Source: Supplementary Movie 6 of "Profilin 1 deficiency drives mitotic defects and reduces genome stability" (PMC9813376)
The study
The authors remove or reduce Profilin 1, a small actin-binding protein encoded by PFN1, in cultured cells and mice, and examine cell division and the genome.

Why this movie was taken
It follows individual cells and their daughters over time. The cells are human hTERT-RPE1 (non-transformed retinal pigment epithelium), homozygous PFN1 knock-out (PFN1-/-, CRISPR/Cas9), not synchronised. Separate movies show wild-type and heterozygous cells. Left panel: merge of DNA (H2B-mCherry, red) and microtubules (EGFP-Tubulin, green); overlap looks yellow. Right panel: the same field, red DNA channel only. The methods list the mCherry plasmid as mCherry-3xNLS, although the paper calls the marker H2B-mCherry. Live fluorescence imaging, 20x objective, Z-stacks of 12 planes 2.4 µm apart, one every 2 min for about 19 h; playback stated as 10 frames per second. Printed clock is hours:minutes:seconds, from 00:00:00 to 19:06:01. No scale bar is visible in the frames supplied.

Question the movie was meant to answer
How do cells without Profilin 1 go through division, and what becomes of their DNA and daughter cells?

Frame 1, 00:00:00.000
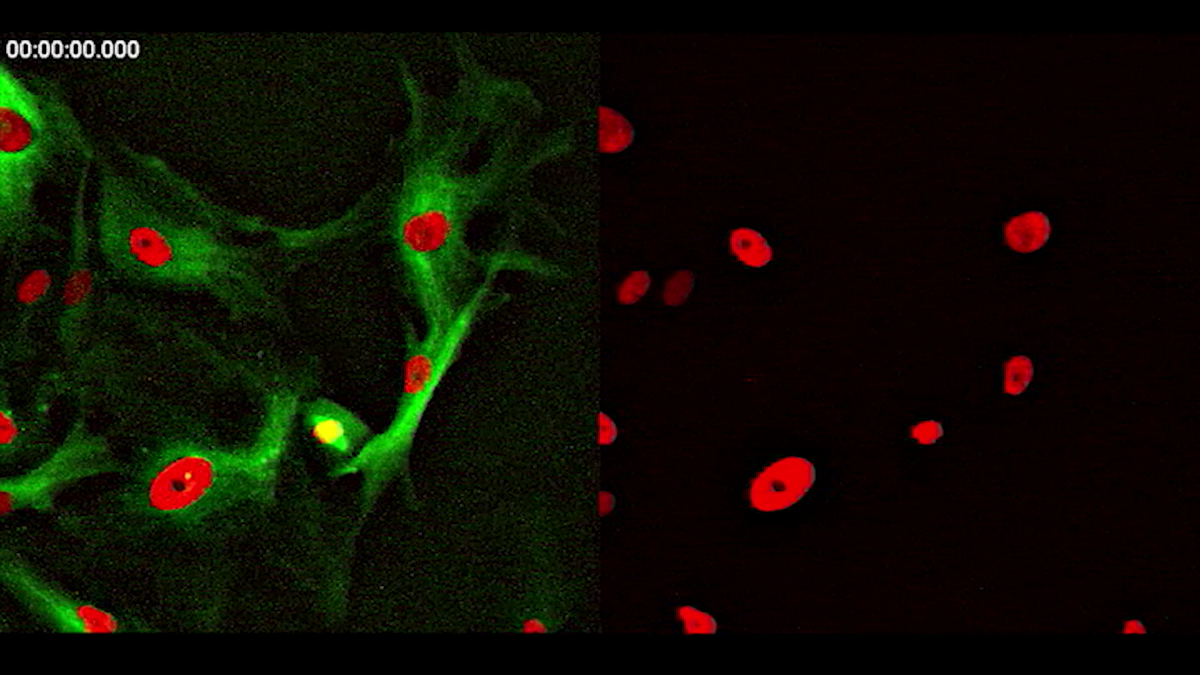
Human RPE1 cells lacking Profilin 1 are mostly in interphase here, spread flat with microtubules running into long, thin processes. Their nuclei are smooth and oval, several with a dark hole that is probably a nucleolus.

Normally, such a cell condenses its chromosomes, rounds up and rebuilds its microtubules into a spindle that separates the sister chromatids. An actomyosin ring then cleaves the cell between them. Profilin 1 supplies actin monomers to formins, which build the filaments for that ring and help build the stiff mitotic cortex. Actin is unlabelled, so its loss must be read through cell shape, spindle behaviour and whether the daughters separate.

One cell is probably already in mitosis: its DNA is compact and overlaps dense tubulin, as expected of chromosomes on a spindle. Its outline is still somewhat angular, so rounding may be incomplete, although a shrinking, dying cell could also look condensed, and later frames must decide.

A neighbour has a nucleus much larger than most, possibly reflecting extra DNA after an earlier failed division, but also compatible with late cell cycle or flatter spreading. Two dim nuclei lie close together elsewhere; they could be recent sisters or share one cytoplasm. One frame cannot tell whether these features come from losing Profilin 1.

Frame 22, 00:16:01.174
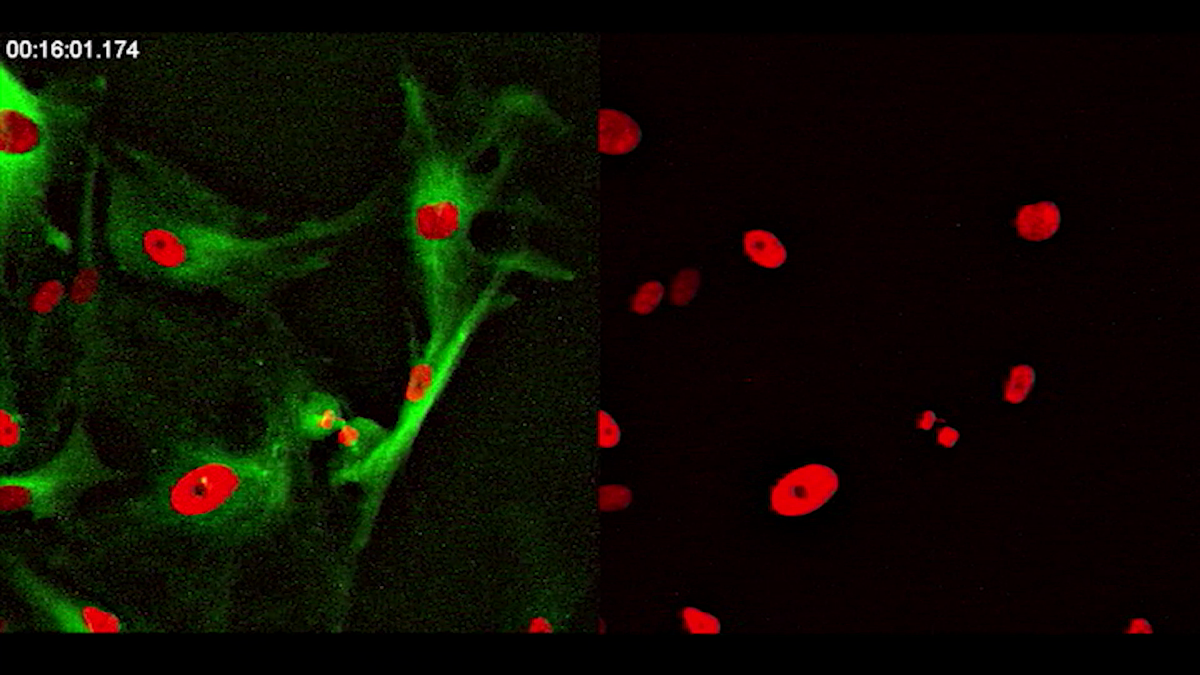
The condensed cell was in mitosis, not dying: it enters anaphase and begins to cleave, but its sister chromatids do not part cleanly. Its single DNA mass splits into two by 2 min as the spindle pulls the chromatids apart, and the masses keep separating through about 10 min. By 10–12 min a furrow has pinched the cell into two rounded lobes, so ingression can begin without Profilin 1, probably using actin built by other routes. Tubulin overlapping the DNA also falls, consistent with spindle disassembly. The marker stays on the chromosomes throughout, as H2B would; a purely NLS-carried protein should disperse once the nuclear envelope breaks down.

From 4 to 12 min a strand of DNA signal joins the two masses through the closing furrow, so this is very probably an anaphase chromatin bridge. By 14 min the strand no longer spans the gap: a short tail remains on one mass only, pointing toward the other. The bridge has probably broken or been cut near its far end, although a thread too thin to detect could remain. Trapped DNA could delay or reverse the final cut; abscission is not yet shown. The other cells remain in interphase.

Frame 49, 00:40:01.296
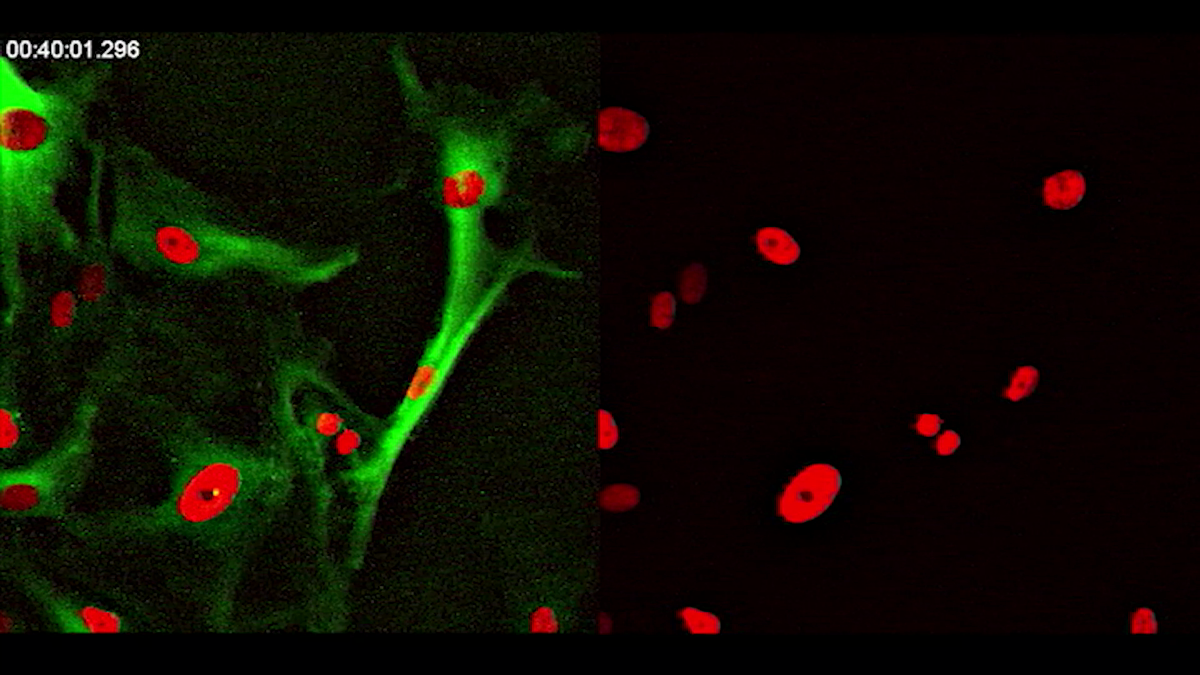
The divided cell is leaving mitosis: its two DNA masses decondense into small, rounder nuclei that enlarge steadily from about 22 to 40 min, as expected once envelopes re-form and import resumes. One nucleus is smooth. The other keeps the tail left by the bridge, which starts as a distinct spike and shortens to a small point on its edge by 40 min as the nucleus swells, so the bridge DNA is probably being gathered into that nucleus rather than lost.

The rounded lobes flatten by 22–24 min, and microtubules then reappear as arcs around the pair, so the cytoplasm is respreading with an interphase array. Sister nuclei normally move apart as daughters crawl away, but these stay almost touching, and no clear boundary or bright midbody bundle is visible between them. The furrow may have regressed, leaving one binucleate cell, or thin daughters may still be joined by an intercellular bridge; tubulin alone cannot distinguish these.

Elsewhere, two interphase cells withdraw long processes or sheets, showing that they can still remodel their shape without Profilin 1.

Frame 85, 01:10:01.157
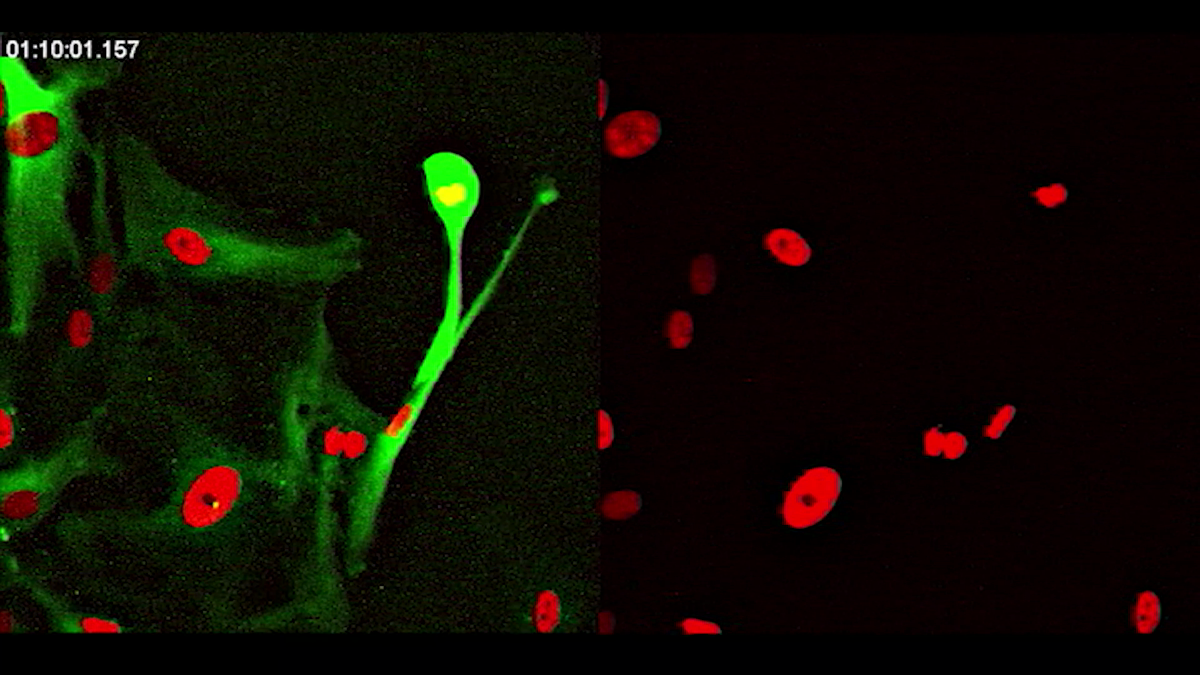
A second cell enters mitosis. Its nucleus is indented by a tubulin-rich spot at 40–44 min, probably centrosomal microtubules pressing on the envelope. By 50 min tubulin overlaps the now smaller, denser DNA, so the envelope probably broke down in between, letting microtubules reach the chromosomes.

The cell rounds incompletely: its spread margins withdraw into a thick column by 50 min, then the DNA-bearing end swells into a teardrop by 60 min while its stalk thins through 70 min. Losing Profilin 1 may weaken the actin cortex that drives rounding, but some wild-type RPE1 cells also keep long processes in mitosis. At 70 min the DNA is compact but irregular, with no clear metaphase plate. That suggests prometaphase; a dying cell could look similar, so anaphase would settle it. The stalk overlaps a neighbour, whose nucleus slides along it and narrows.

The earlier sister nuclei move together and now touch or overlap, favouring one binucleate cell without proving it.

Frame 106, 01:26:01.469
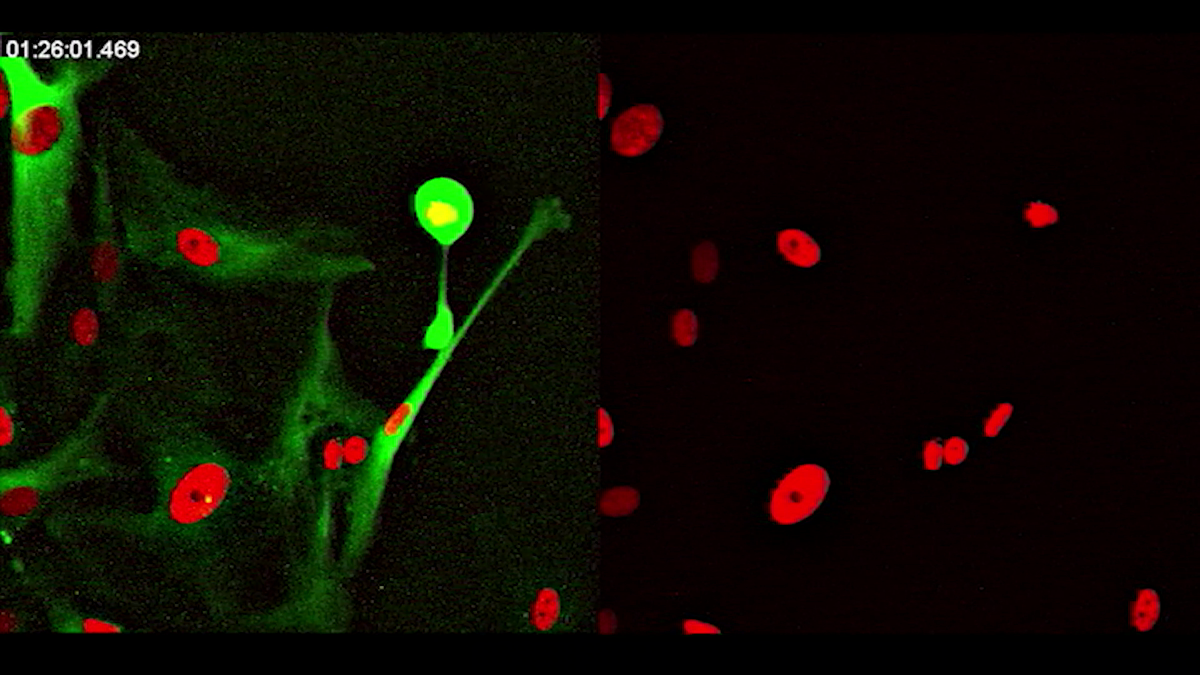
The second mitotic cell completes much of its delayed rounding but has not entered anaphase. Its DNA-bearing body goes from teardrop to nearly spherical by 86 min. The stalk shrinks to a thread, while the tail withdraws off the neighbour and gathers into a DNA-free lobe. This is not cytokinesis, because all the visible chromatin stays in the body. Cortical tension and hydrostatic pressure probably round the body, while the tail stays behind at a lingering adhesion, so the cortex can still contract without Profilin 1.

The DNA remains one compact, irregular mass with no clear plate, at least 36 min after it first looked mitotic. Unaligned chromosomes may be holding the spindle checkpoint on, though a tilted plate or early death is also possible.

The neighbour keeps its own bright tubulin and narrow nucleus after the tail leaves, and its far tip spreads into a small fan.

The sister nuclei separate slightly, with a gap from about 82 min, so their earlier contact was weaker evidence for a binucleate cell than I suggested.

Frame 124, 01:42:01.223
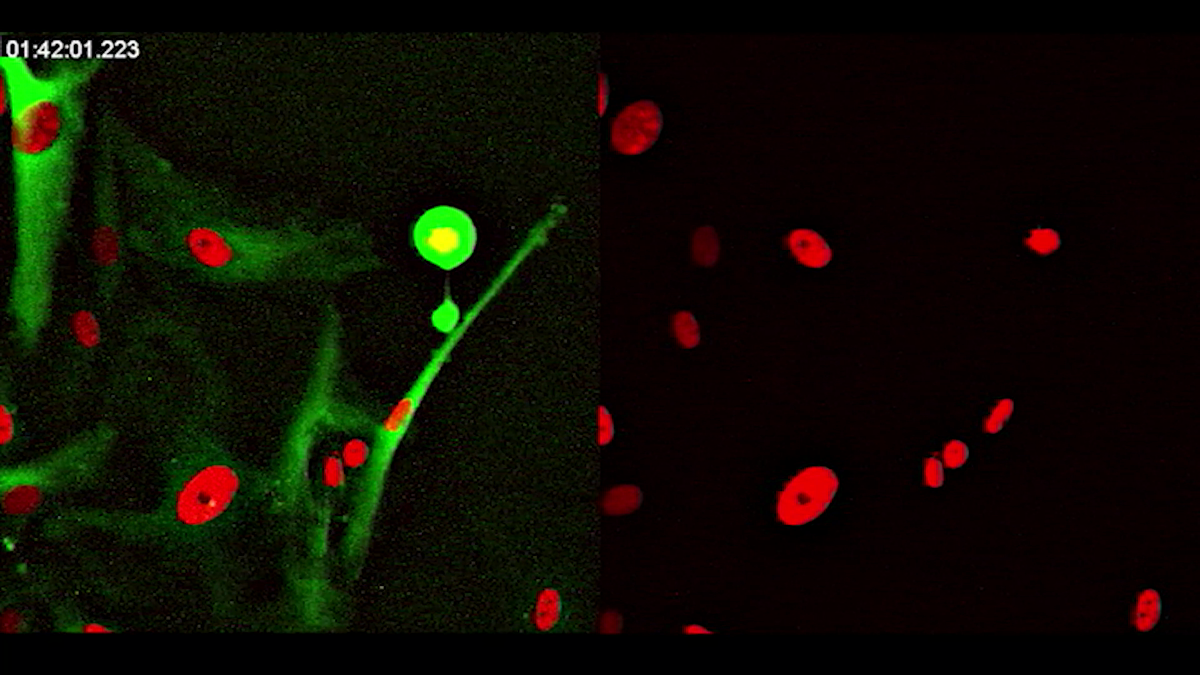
The second mitotic cell is now nearly fully rounded but still has not entered anaphase. Its main body becomes circular and slightly larger while the DNA-free lobe shrinks and the thread between them shortens, suggesting that cytoplasm is flowing back into the body. Most of the shortening comes from the body moving toward the lobe, so the tail is probably still the firmer anchor, with tension in the thread pulling the body in.

The chromosomes stay in one compact, irregular mass, at least 52 min after the DNA first looked mitotic. Unperturbed RPE1 cells usually reach anaphase within about half an hour, so a checkpoint delay is plausible, but the saturated tubulin signal hides the spindle.

The sister nuclei slide further apart, weakly favouring separate daughters, though nuclei can also shift within shared cytoplasm.

A spread interphase cell replaces its pointed process with a broader leading sheet, and its nucleus follows. Arp2/3-built actin could drive this without Profilin 1. The narrow neighbour's terminal fan collapses, so that spreading was temporary.

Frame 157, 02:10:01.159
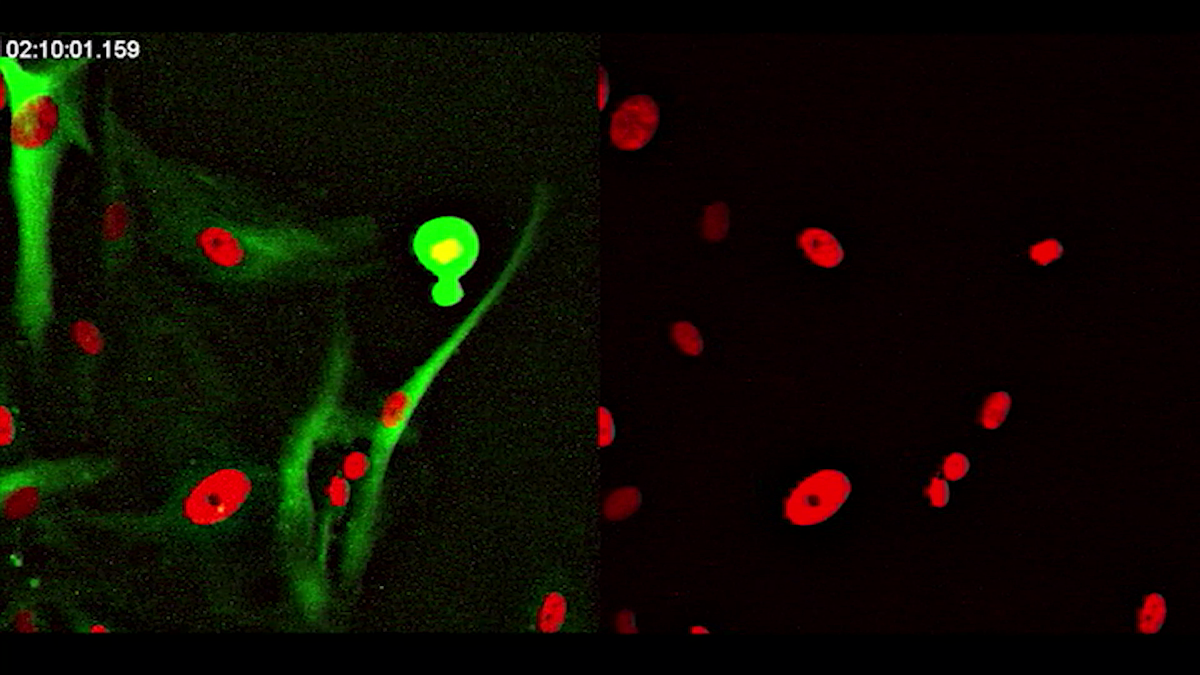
The second mitotic cell is taking its tail back in, yet it still has not entered anaphase. Up to about 112 min the body moves toward the DNA-free lobe and is drawn to a point where the thread joins it, as expected if the thread is under tension. The lobe then moves toward the body instead, so its adhesion has probably loosened. They meet by about 116–120 min, and by 130 min a broad neck joins them. This supports continuous cytoplasm returning to the body, so the cell can nearly finish rounding without Profilin 1, only slowly.

The DNA changes outline but stays one compact mass, at least 80 min after it first looked mitotic. That strengthens the case for mitotic delay, though cause and fate remain open.

The sister nuclei shift together while staying close, weakening my reading that they were separating. One carries a small, dimmer knob on the side facing its sister. This can be followed back to the tail that the chromatin bridge left on the same nucleus, so it is probably a bridge remnant. The narrow neighbour's nucleus broadens as its far process thins and bends, perhaps because lateral squeezing eases.

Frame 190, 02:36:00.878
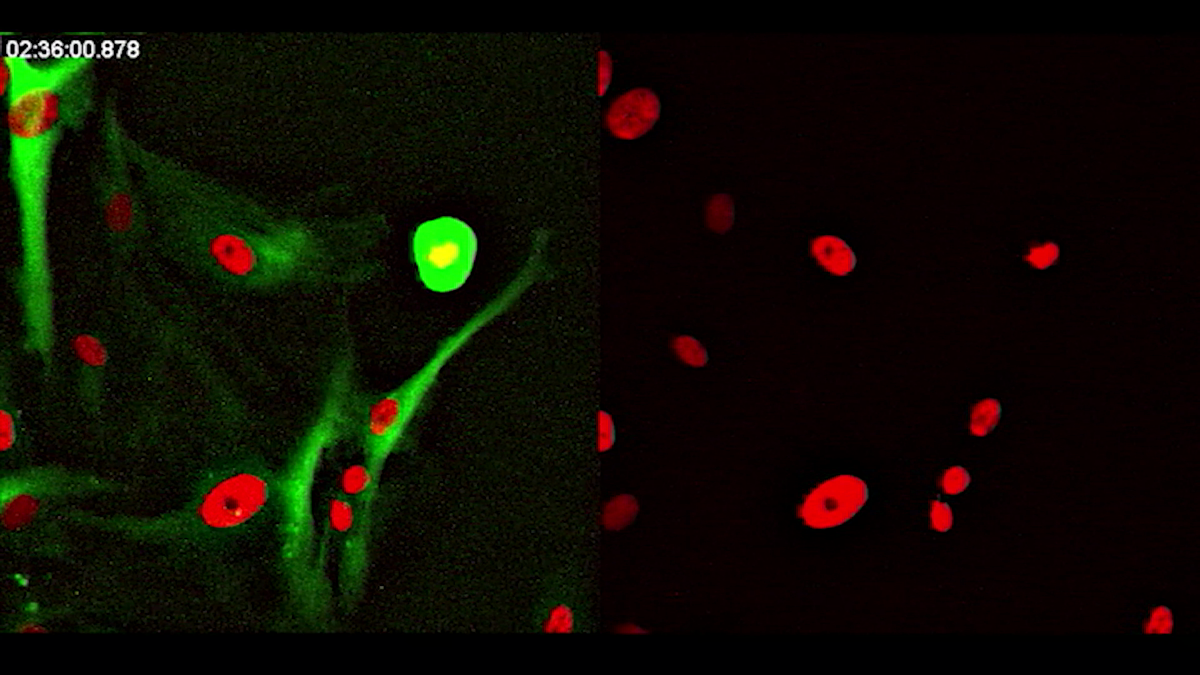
The second mitotic cell has finished reabsorbing its tail, yet its chromosomes still have not separated. The neck widens until 140 min, becomes a blunt taper by 146 min and merges into one slightly egg-shaped body by 152–156 min. This confirms that the lobe was retained cytoplasm. Probably the loss of its adhesion let cortical tension even out the outline, so rounding without Profilin 1 is slow here rather than blocked.

The DNA stays condensed at least 106 min after it first looked mitotic, but its lobed outline keeps changing, with short projections coming and going. Chromosomes moving on or off a poorly aligned spindle would do this, as would a turning plate. The absence of scattered DNA fragments or surface blebbing weakly argues against apoptosis. Because rounding is now nearly complete without anaphase, incomplete rounding alone is a less likely cause of the delay.

The sister nuclei part again, leaving a clear gap, but still share no visible boundary. The lower one keeps its knob on the side facing its sister, now standing off the nucleus on a thin neck, so the bridge remnant has been neither fully absorbed nor lost.

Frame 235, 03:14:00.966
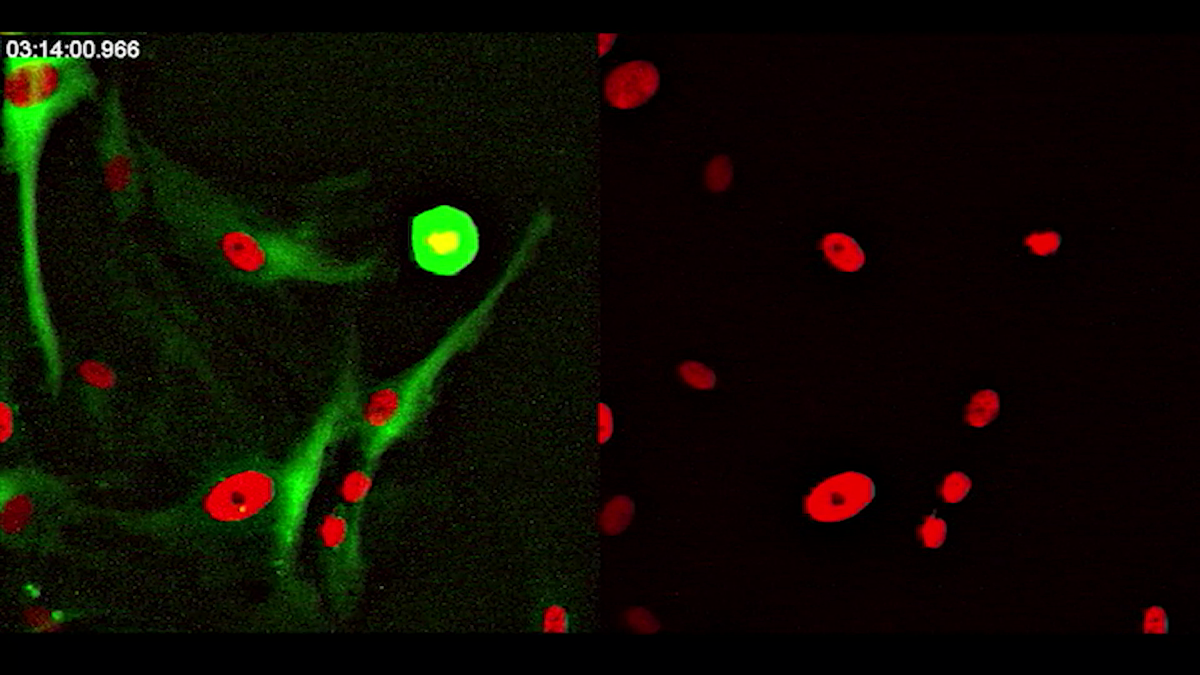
The second mitotic cell holds its arrest: its outline goes from slightly egg-shaped to almost circular, but its chromosomes remain one compact, lobed mass at least 144 min after they first looked mitotic. No anaphase follows full rounding, further weakening incomplete rounding as the ongoing cause. Unattached chromosomes could be keeping the checkpoint on. The mass is now broader than it is deep, perhaps a crude plate, but the saturated tubulin hides the spindle. The intact outline still gives no sign of apoptosis.

The sister nuclei move further apart, and the lower one still carries its thin, knobbed point on the side facing its sister. Its continuity with the earlier tail makes a remnant of the chromatin bridge likelier than a newly formed bleb.

The narrow neighbour's far process lengthens and thins until about 176–182 min, then partly retracts. In another interphase cell, the nucleus moves away as a broad process thins into a long tail, probably migration with slow rear release.

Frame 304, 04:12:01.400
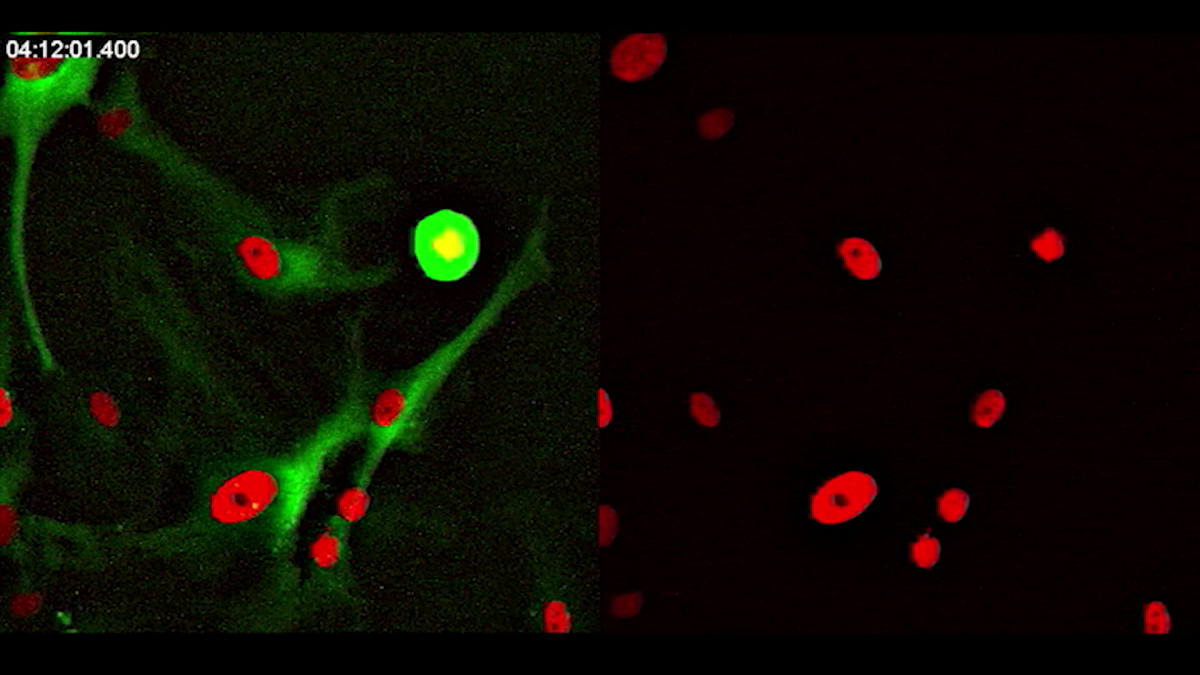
The second mitotic cell remains arrested, now at least 202 min after its chromosomes first looked mitotic. They never split into two masses, and the cell stays round without a furrow. The DNA goes from broader than deep to a compact, roughly diamond-shaped mass, weakening my suggestion of a crude plate; a turning plate or shifting unaligned chromosomes could explain this. Persistent condensation fits continued checkpoint signalling, which keeps cyclin B from being destroyed. The lack of fragmentation or blebbing still argues against apoptosis, though slow death remains possible.

The sister nuclei travel together at nearly constant spacing, consistent with shared cytoplasm or daughters still tethered. The lower one keeps its small knobbed point facing its sister throughout, which fits a bridge remnant that has become a stable part of that nucleus.

Among interphase cells, the tubulin-bright cell advances while its long tail thins behind a slowly shifting tip, supporting slow rear release. The cell beside the mitotic one narrows its rear sheet into a band as its nucleus moves slightly away from it.

